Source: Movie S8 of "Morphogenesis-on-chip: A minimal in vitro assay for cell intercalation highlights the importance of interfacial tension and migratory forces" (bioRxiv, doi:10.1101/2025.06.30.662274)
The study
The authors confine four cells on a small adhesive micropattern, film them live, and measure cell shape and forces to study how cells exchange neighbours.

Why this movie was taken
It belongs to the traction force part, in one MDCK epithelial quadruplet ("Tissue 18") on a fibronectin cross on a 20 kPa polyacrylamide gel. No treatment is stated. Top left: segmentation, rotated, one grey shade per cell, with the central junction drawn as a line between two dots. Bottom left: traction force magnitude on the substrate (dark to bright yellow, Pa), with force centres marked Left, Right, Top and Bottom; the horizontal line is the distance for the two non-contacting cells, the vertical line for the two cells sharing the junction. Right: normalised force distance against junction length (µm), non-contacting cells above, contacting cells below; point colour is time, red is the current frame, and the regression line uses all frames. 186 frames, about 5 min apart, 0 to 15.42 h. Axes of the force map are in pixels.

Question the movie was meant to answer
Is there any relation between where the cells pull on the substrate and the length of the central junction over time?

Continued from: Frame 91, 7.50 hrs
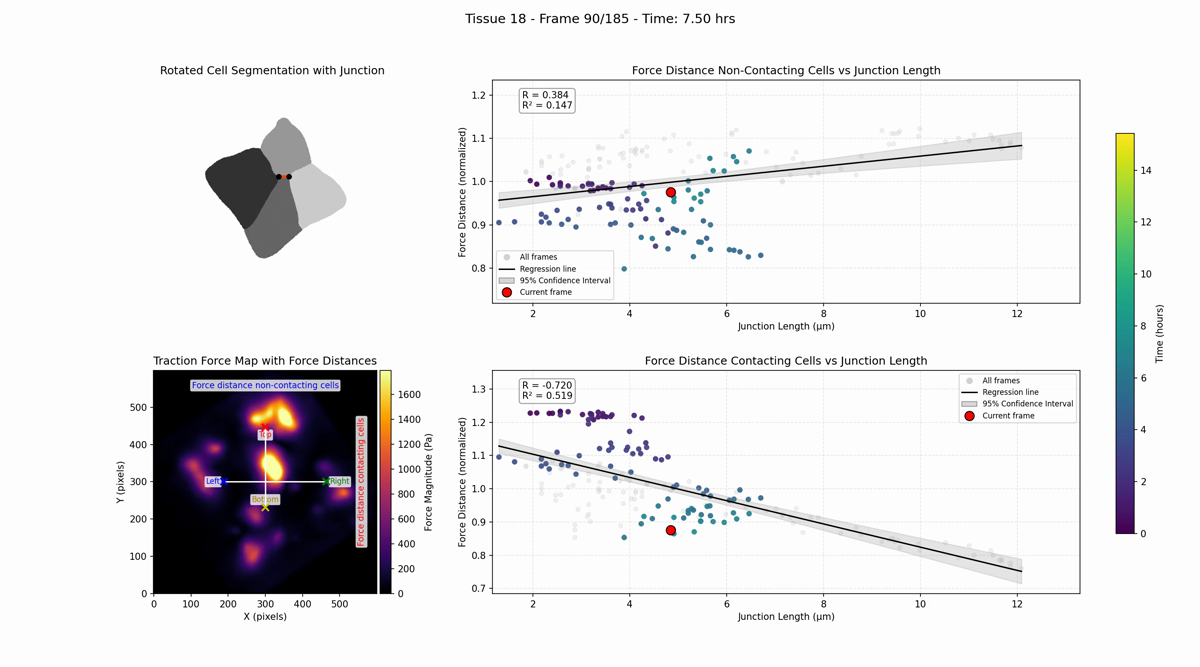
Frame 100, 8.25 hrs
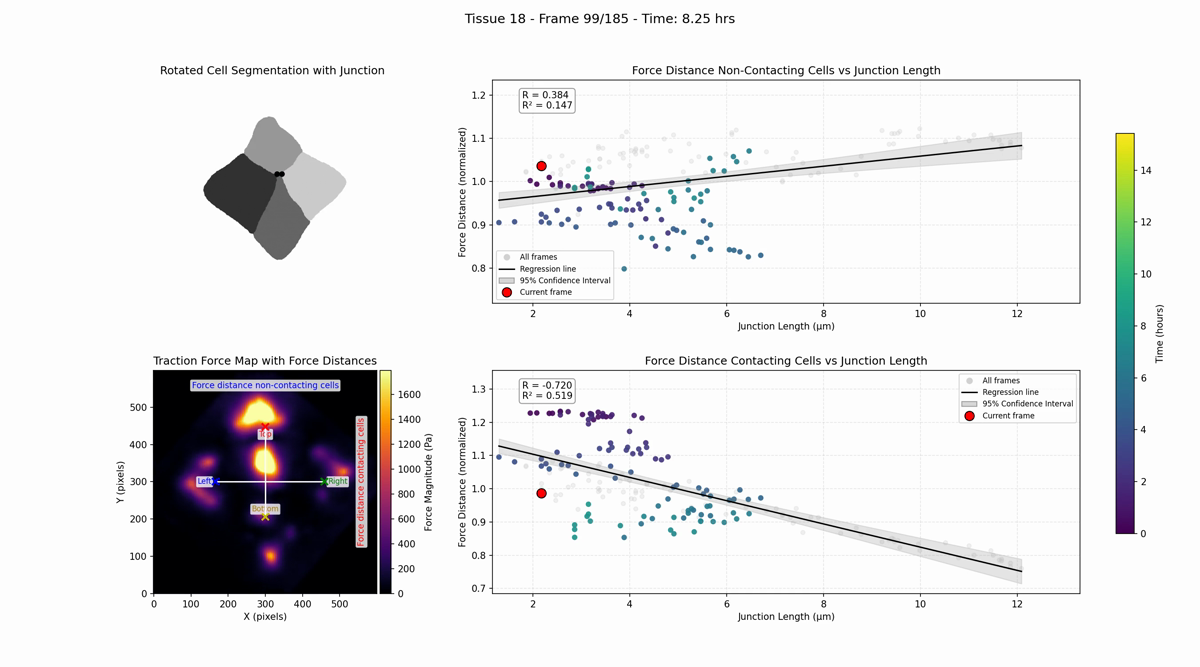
The top and bottom cells again lose most of their shared contact, bringing the quartet back near a four-way vertex with all neighbours kept. The junction falls quickly from 4.9 to about 3.2 µm by 7.67 h, stays near 3 µm and reads about 2.2 µm at 8.25 h. The same cell outlines serve for 7.83–8.00 h and again for 8.08–8.17 h, so the timing of the last loss is uncertain.

The bottom cell draws its outer traction into a smaller, brighter spot during the first shortening, but its total outer traction declines. The top cell's two outer patches merge into one above-ceiling region, and the vertex hotspot stays saturated. The quartet thus keeps loading the vertex and the top cell's end, with no sign that the bottom end is reinforced.

The contacting distance barely rises during the first drop, dips to about 0.85 at 8.00 h and then climbs to 0.99, alongside a non-contacting rise to 1.04. The quartet also swings counterclockwise by 15–20°, but turning the 7.50 h pattern by that angle would hardly change the contacting distance. The bottom cell now covers only about half as much of the vertex hotspot and the left cell covers more, so its force centre probably moves outward mainly because the cell borders shifted.

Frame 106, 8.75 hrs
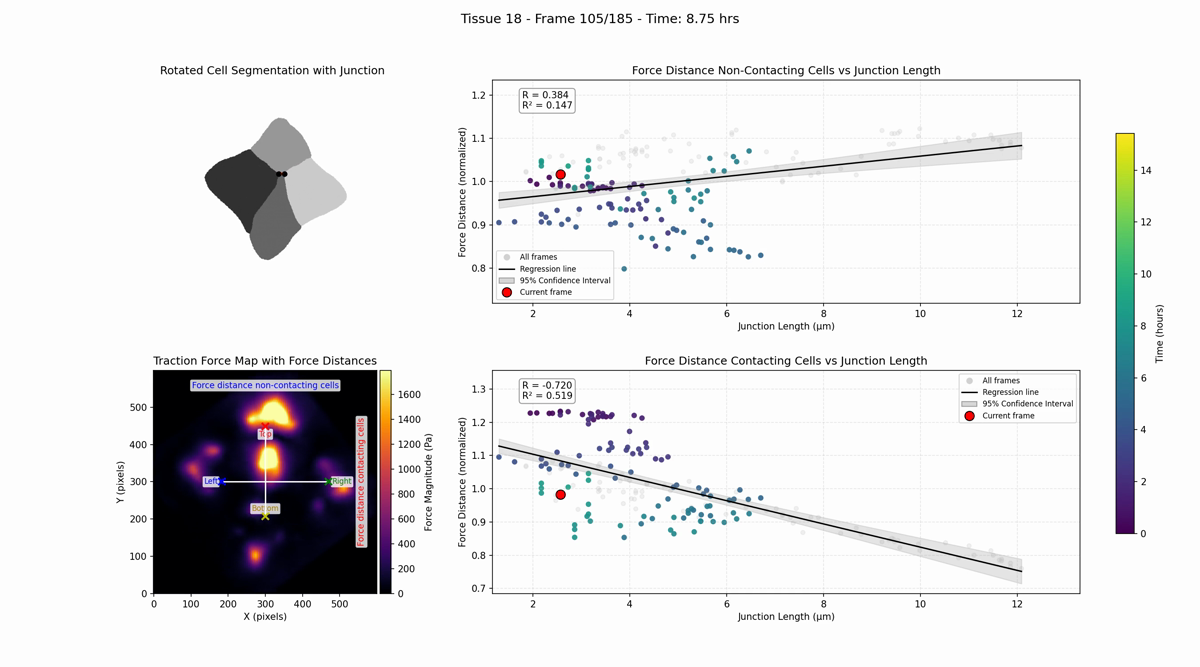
The quartet lingers beside the four-way vertex without completing a neighbour exchange. The top and bottom cells hold between about 2.2 and 3.2 µm of contact, ending near 2.6 µm. One set of outlines serves for 8.25–8.42 h, and the outline at 8.50 h repeats that of 8.08–8.17 h, so the apparent plateau and rebound cannot be read as junction flicker.

The cells largely keep their grip: the vertex hotspot and the top cell's outer region stay above the map's ceiling, while the left cell's lower arc fades, leaving two separate patches. The quartet turns clockwise by roughly 10–15°, back to upright.

The contacting distance climbs from 0.99 to 1.02 while the outlines are unchanged, so a small real shift of traction moves it. It peaks at about 1.04 near 8.58 h, then falls to 0.98; the non-contacting distance eases from 1.05 to 1.02. The turn alone would hardly lower the contacting distance, so traction and cell borders near the vertex probably matter more than the axis effect here. Yet early on, similar junction lengths accompanied contacting distances near 1.22, so junction length alone does not set where these cells pull; the strong adhesions near the vertex probably now matter too.

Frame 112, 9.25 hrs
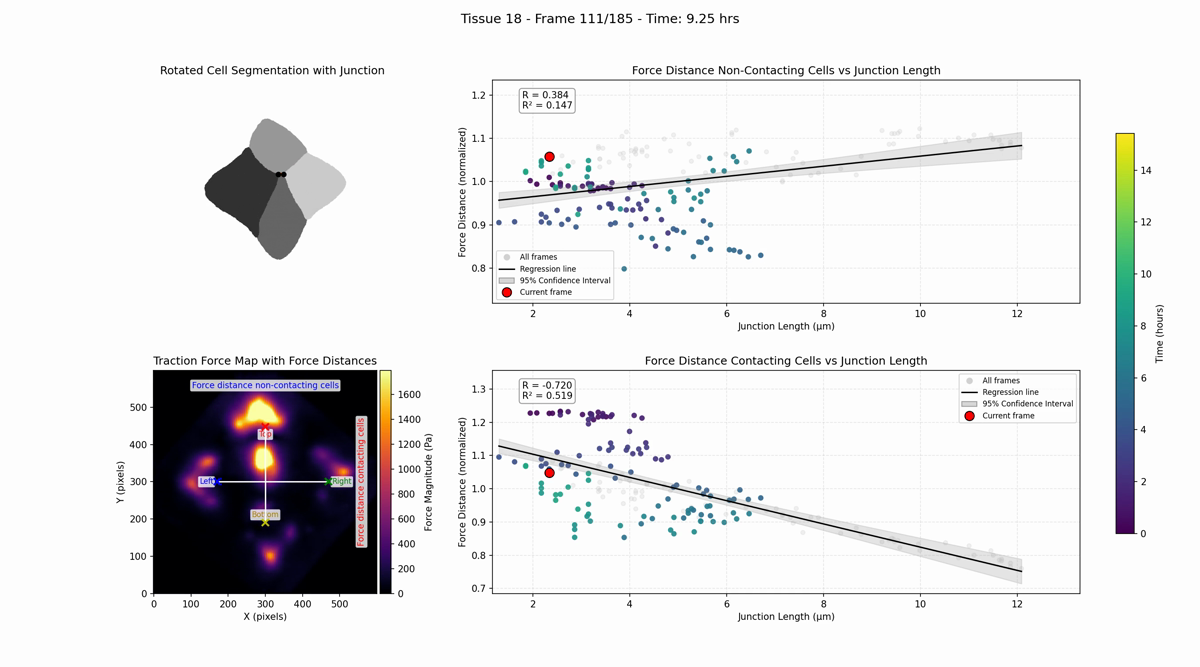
The quartet stays poised beside the four-way vertex: the top and bottom cells still hold a sliver of contact, and no exchange is visible. Their junction goes from 2.6 to about 2.9 µm, reads 2.5 µm at 8.92–9.00 h and 1.9 µm at 9.08–9.17 h (each pair of times shares one outline), and returns to 2.3 µm, all within the range where vertex placement matters. After a brief further clockwise tilt at 8.83 h, the arrangement swings back, passing upright by 9.25 h.

The contacting distance dips to 0.94 with that tilt, then jumps to about 1.07 by 9.08 h as the bottom force centre moves outward. Tilt then resembles that at 8.75 h, when the distance was only 0.98, so my axis explanation is incomplete. Two changes probably add up: the bottom cell's outer patch strengthens from about 900 to nearly 1,300 Pa, and a slight border shift leaves it a smaller share of the vertex hotspot.

By 9.25 h the left cell rejoins its patches into a brighter arc, probably by renewed adhesion. Its force centre moves outward, lifting the non-contacting distance to 1.06 while the contacting one slips to 1.05.

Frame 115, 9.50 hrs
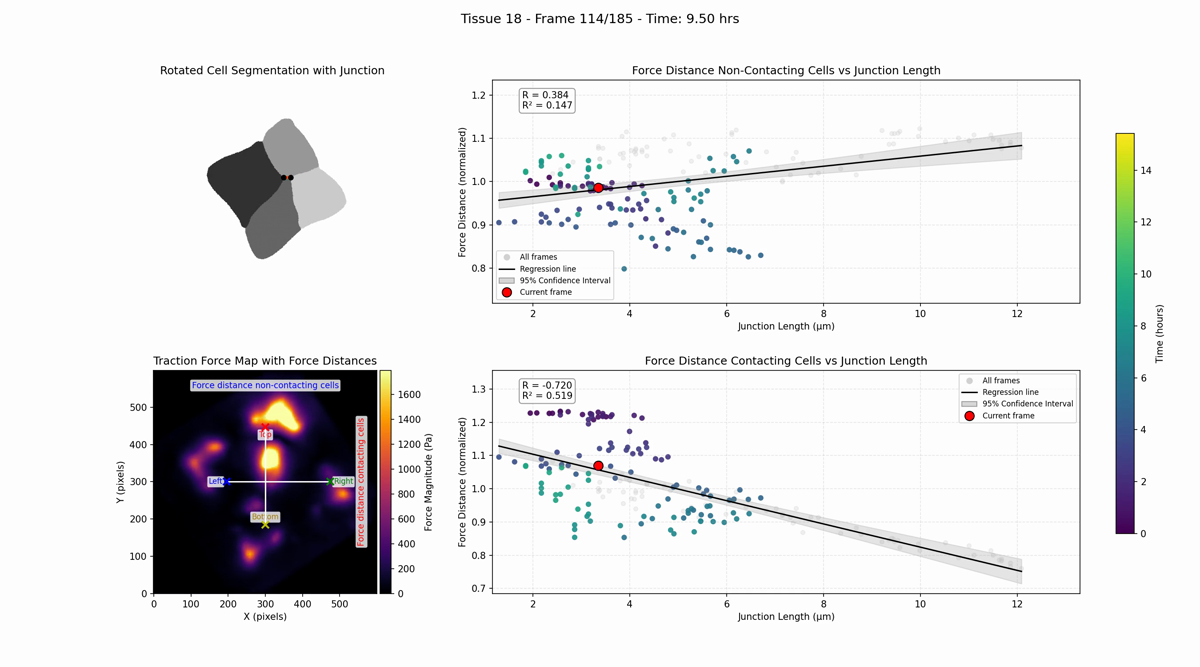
The top and bottom cells regain a little shared contact, backing slightly away from the four-way vertex with all neighbours kept. Their junction lengthens from about 2.3 to 3.4 µm, mostly between 9.33 and 9.42 h, then holds. The quartet meanwhile tilts clockwise by roughly 15–20°, fastest at the end, so the short junction has again swung relative to the cells; uneven vertex tension could probably do this, or small vertex placement errors.

The cells keep much the same grip, with the vertex hotspot and top cell's outer region still above the map's ceiling. The non-contacting distance falls from 1.06 to 0.985, mainly because the left force centre moves inward, as tilt could produce. The contacting distance instead edges up to about 1.07 and stays there as the bottom force centre moves slightly outward. My axis effect therefore does not apply equally to both pairs: a slight shift in the bottom cell's pulling, or in the traction assigned to it, probably offsets the tilt.

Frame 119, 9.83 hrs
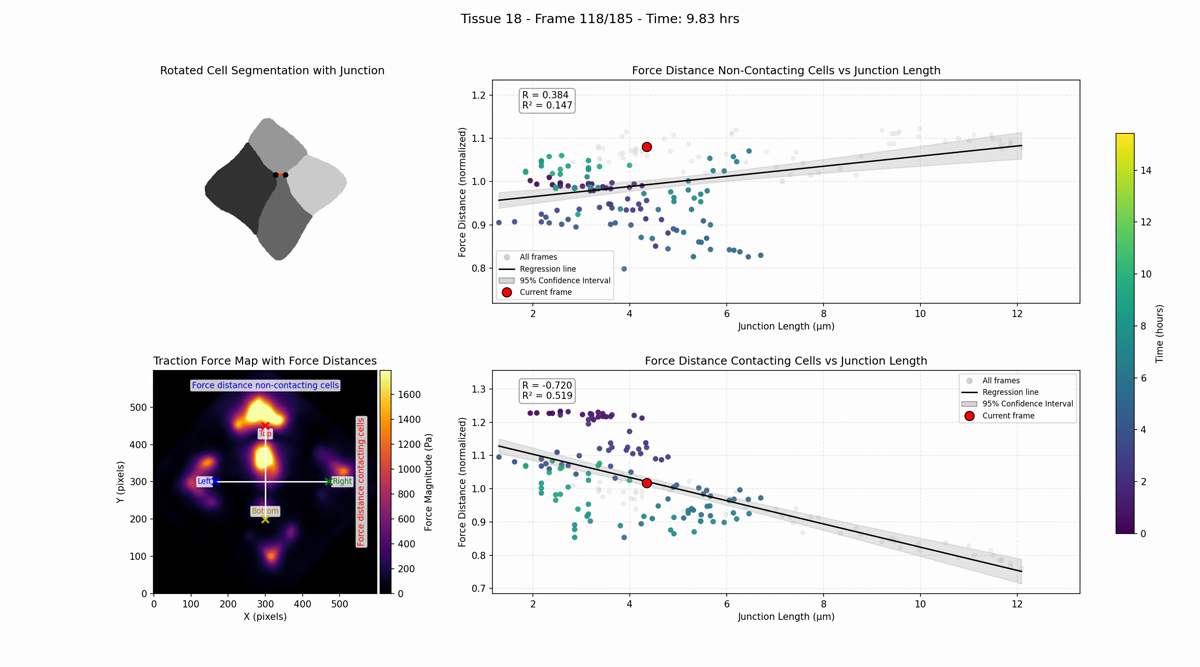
The top and bottom cells first lose contact, then rebuild more of it, moving back from the four-way vertex without exchanging neighbours. Their junction shortens from about 3.4 to 2.4 µm at 9.58 h, barely recovers, then reaches 4.0 µm at 9.75 h and nearly 4.4 µm. The quartet meanwhile turns counterclockwise back to roughly upright, mostly in the last step.

The left force centre moves outward, raising the non-contacting distance from 0.985 to 1.08, as the returning orientation could produce. The contacting distance instead falls from a brief 1.085 to about 1.02 as the bottom centre moves inward and the top one stays put. Both pairs therefore follow their whole-movie trends, and the axis effect cannot explain the contacting fall.

The vertex hotspot stays saturated with little change. The bottom cell may pull harder there, but a wider junction could also assign it more of that hotspot, so part of the correlation may come from how traction is divided between cells.

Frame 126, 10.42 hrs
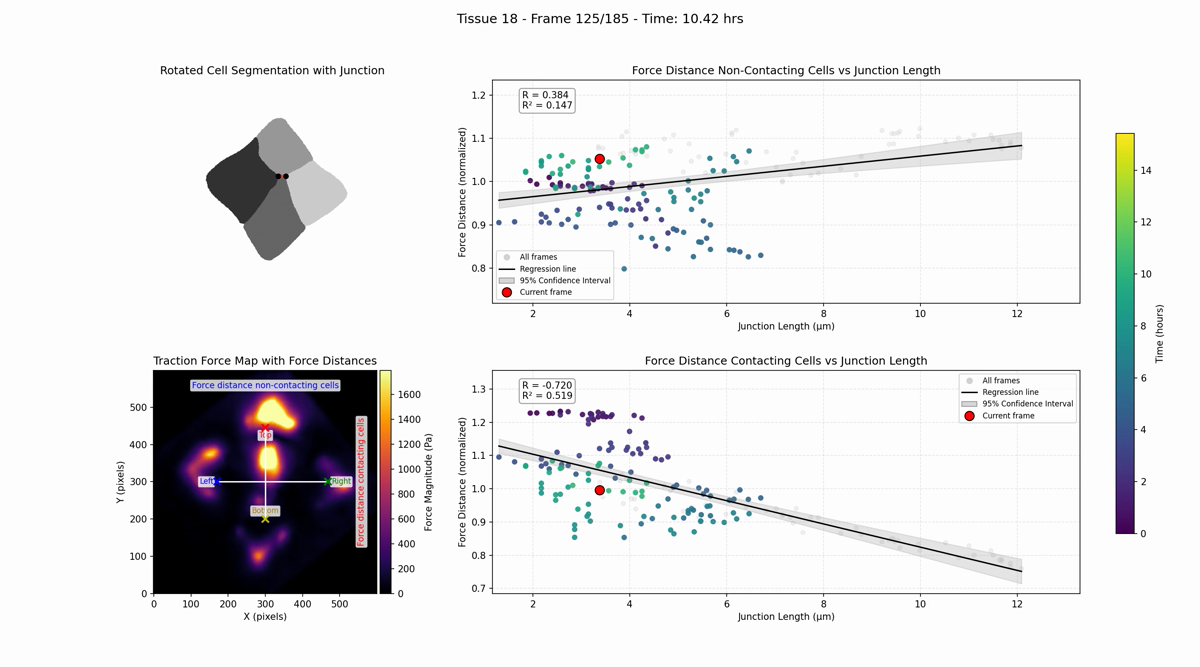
The top and bottom cells give back about 1 µm of their shared contact, and the quartet drifts toward the four-way vertex again without exchanging neighbours. The junction holds near 4.1–4.4 µm until about 10.0 h, shortens to roughly 2.8 µm by 10.33 h, then partly rebounds to 3.4 µm as the quartet gradually tilts clockwise.

The bottom cell broadens modestly, mainly along its border with the left cell, partly reversing the narrowing seen at 7.50 h. The left cell strengthens its upper patch, probably by reinforcing adhesions there, while the strongest loading remains at the vertex and the top cell's outer end.

The non-contacting distance eases from 1.08 to about 1.05, in line with its trend, although tilt could contribute. The contacting distance slips to about 0.99 in the first step and then hardly responds to the main shortening. That weakens my suggestion that junction width sets the bottom cell's share of the vertex hotspot, unless its broader shape or the tilt offsets the effect.

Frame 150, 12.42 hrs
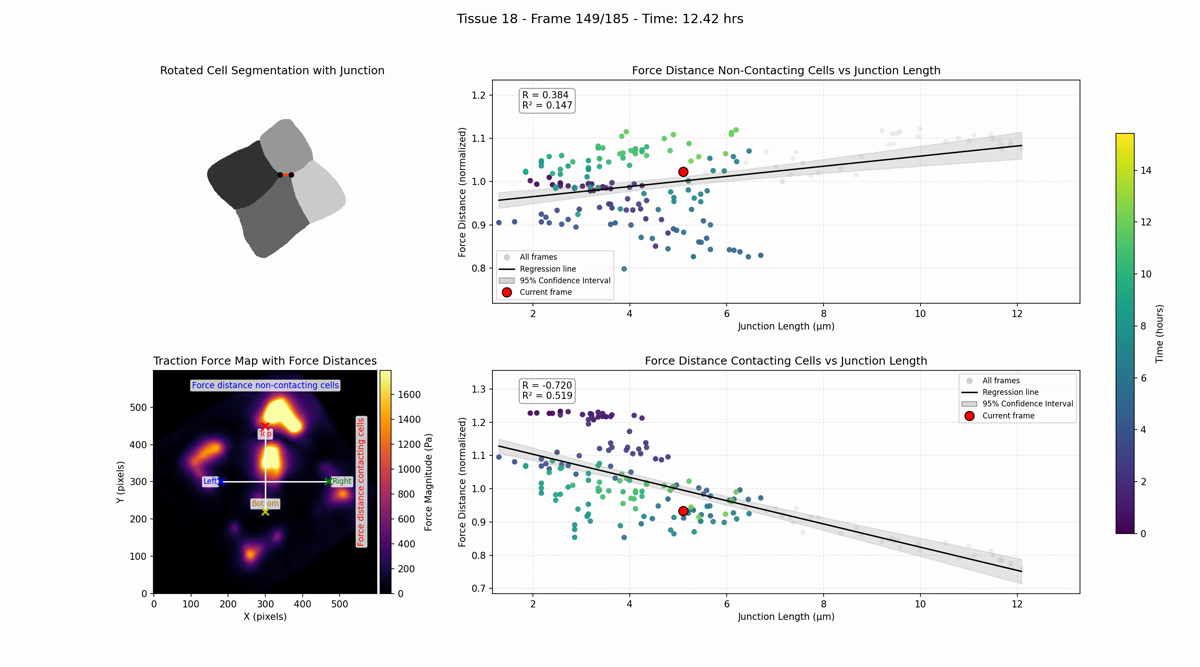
The bottom cell spreads by about a fifth, mainly into the left and right cells' territory, and from 11.75 h it has the largest footprint of the four. The top and bottom cells also rebuild their shared contact, moving the quartet away from the four-way vertex without a neighbour exchange. Their junction lengthens from about 3.4 to 5.2 µm by 11.50 h, drops to 3.8 µm at 11.67 h, then reaches 6.2 µm at 11.92 h before easing to 5.1 µm.

That steepest lengthening happens with little tilt: the contacting distance falls from 1.03 to 0.96 as the bottom force centre moves inward, while the non-contacting distance stays near 1.11. The traction pattern itself changes little. Instead the bottom cell's border advances over the vertex hotspot, raising its share from about a quarter to a third while the left cell's halves. The apparent coupling in this step therefore probably comes mostly from how the hotspot is divided between cells.

By 12.42 h the quartet has swung clockwise and both distances drop, to 1.02 and 0.93. The left cell has meanwhile concentrated its grip in its upper patch as its lower arc faded, and the right cell loads its tip, probably through local adhesion turnover. The vertex hotspot and the top cell's outer grip remain strongest.

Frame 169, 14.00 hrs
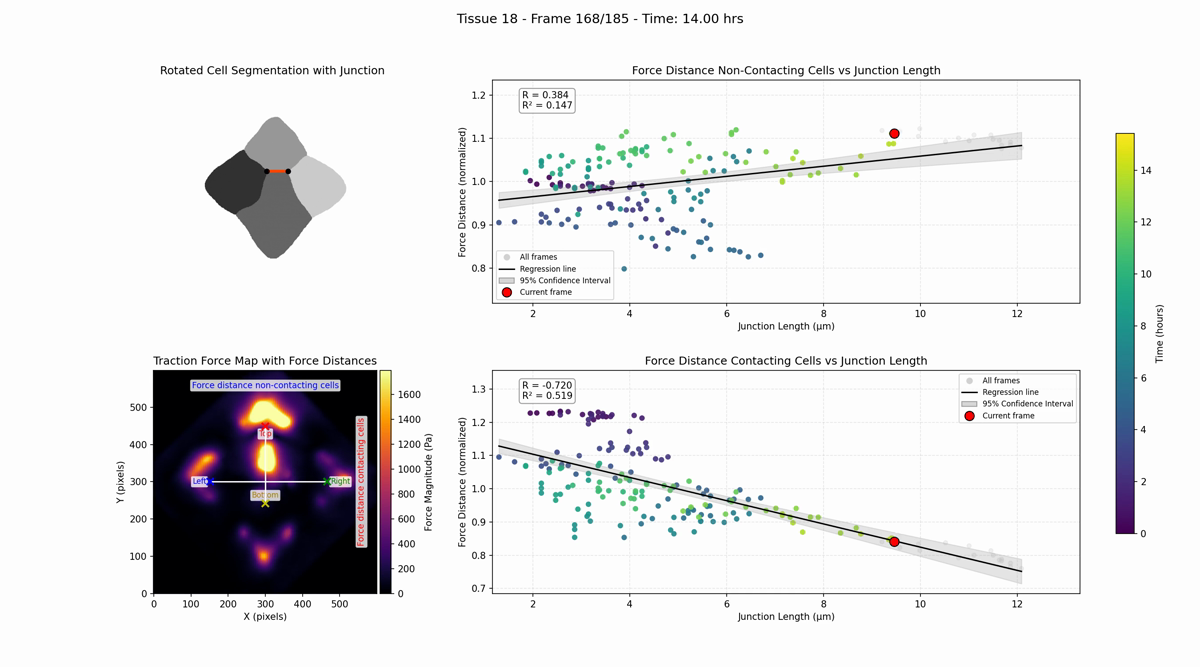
The top and bottom cells now extend their shared contact well beyond its earlier range, pulling the quartet clearly away from the four-way vertex with all neighbours kept. The junction grows from about 5.1 to 8.7 µm by 13.17 h, slips to 7.2 µm, then reaches 9.5 µm, too large a gain to be vertex placement error. The bottom cell spreads further while the left cell loses about a sixth of its footprint. Junction remodelling has probably outweighed the tension that kept shortening it.

The contacting distance falls from 0.93 to 0.84 as the bottom force centre moves inward, rising to 0.92 during the brief shortening. The quartet turns counterclockwise over the last half hour, which should if anything raise this distance, so tilt cannot explain the fall. The non-contacting distance reaches 1.11, though tilt may contribute.

The right cell's tip unloads, but the vertex hotspot and main outer grips persist. The bottom cell's share of the hotspot rises from about 0.3 to nearly 0.5 as the left cell's shrinks, reviving the explanation I weakened at 10.42 h. The 12.42 h traction pattern divided along the new cell borders gives the whole fall, whereas the new pattern divided along the old borders gives none. Much of the correlation may therefore be geometric.

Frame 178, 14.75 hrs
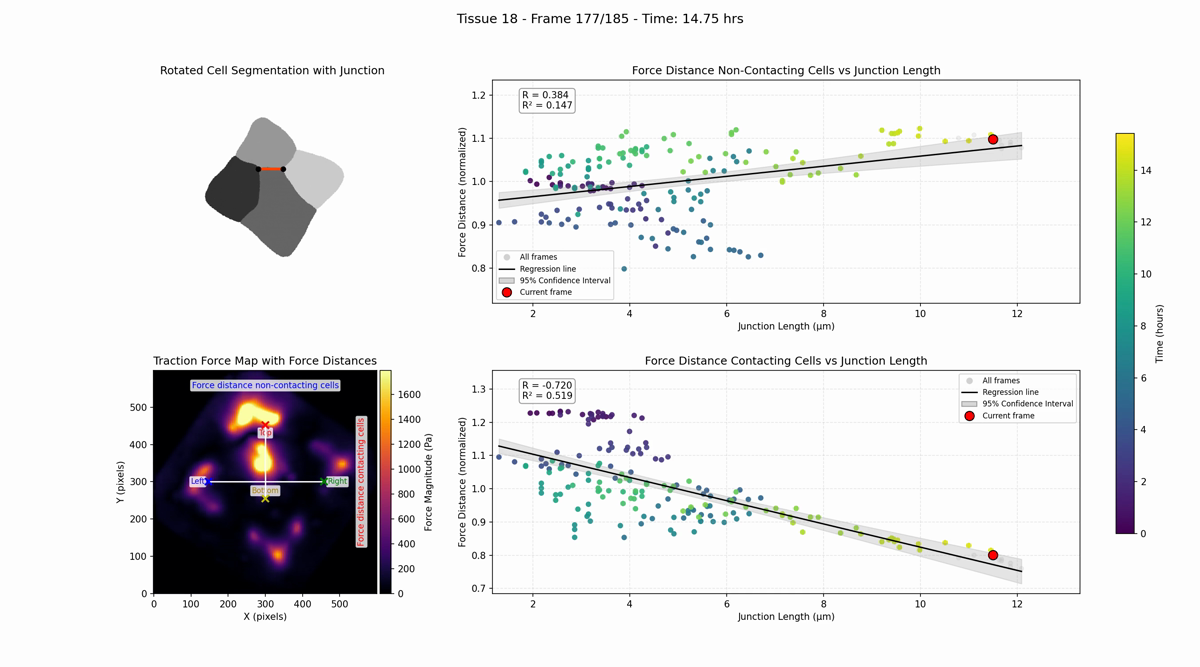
The top and bottom cells keep extending their shared contact, so the quartet moves still further from the four-way vertex with all neighbours kept. Their junction reaches about 10.0 µm at 14.25 h, slips to 9.5 µm, then grows quickly to about 11.5 µm by 14.67 h and holds, its longest so far. Junction assembly and relaxed line tension could both contribute.

While the cells are upright, the contacting distance falls to about 0.815 and rebounds to 0.845 with that brief shortening, so this pair tracks junction length even without tilt. The final drop to 0.80 comes with a counterclockwise swing of the quartet, so orientation probably contributes. The non-contacting distance slips from 1.12 to about 1.10, against its trend.

The vertex hotspot's saturated core shrinks and the left cell's upper patch weakens, while the right cell's tip reloads. The bottom force centre nevertheless moves inward, which argues against stronger central pulling and favours the longer junction changing how traction is divided between cells.

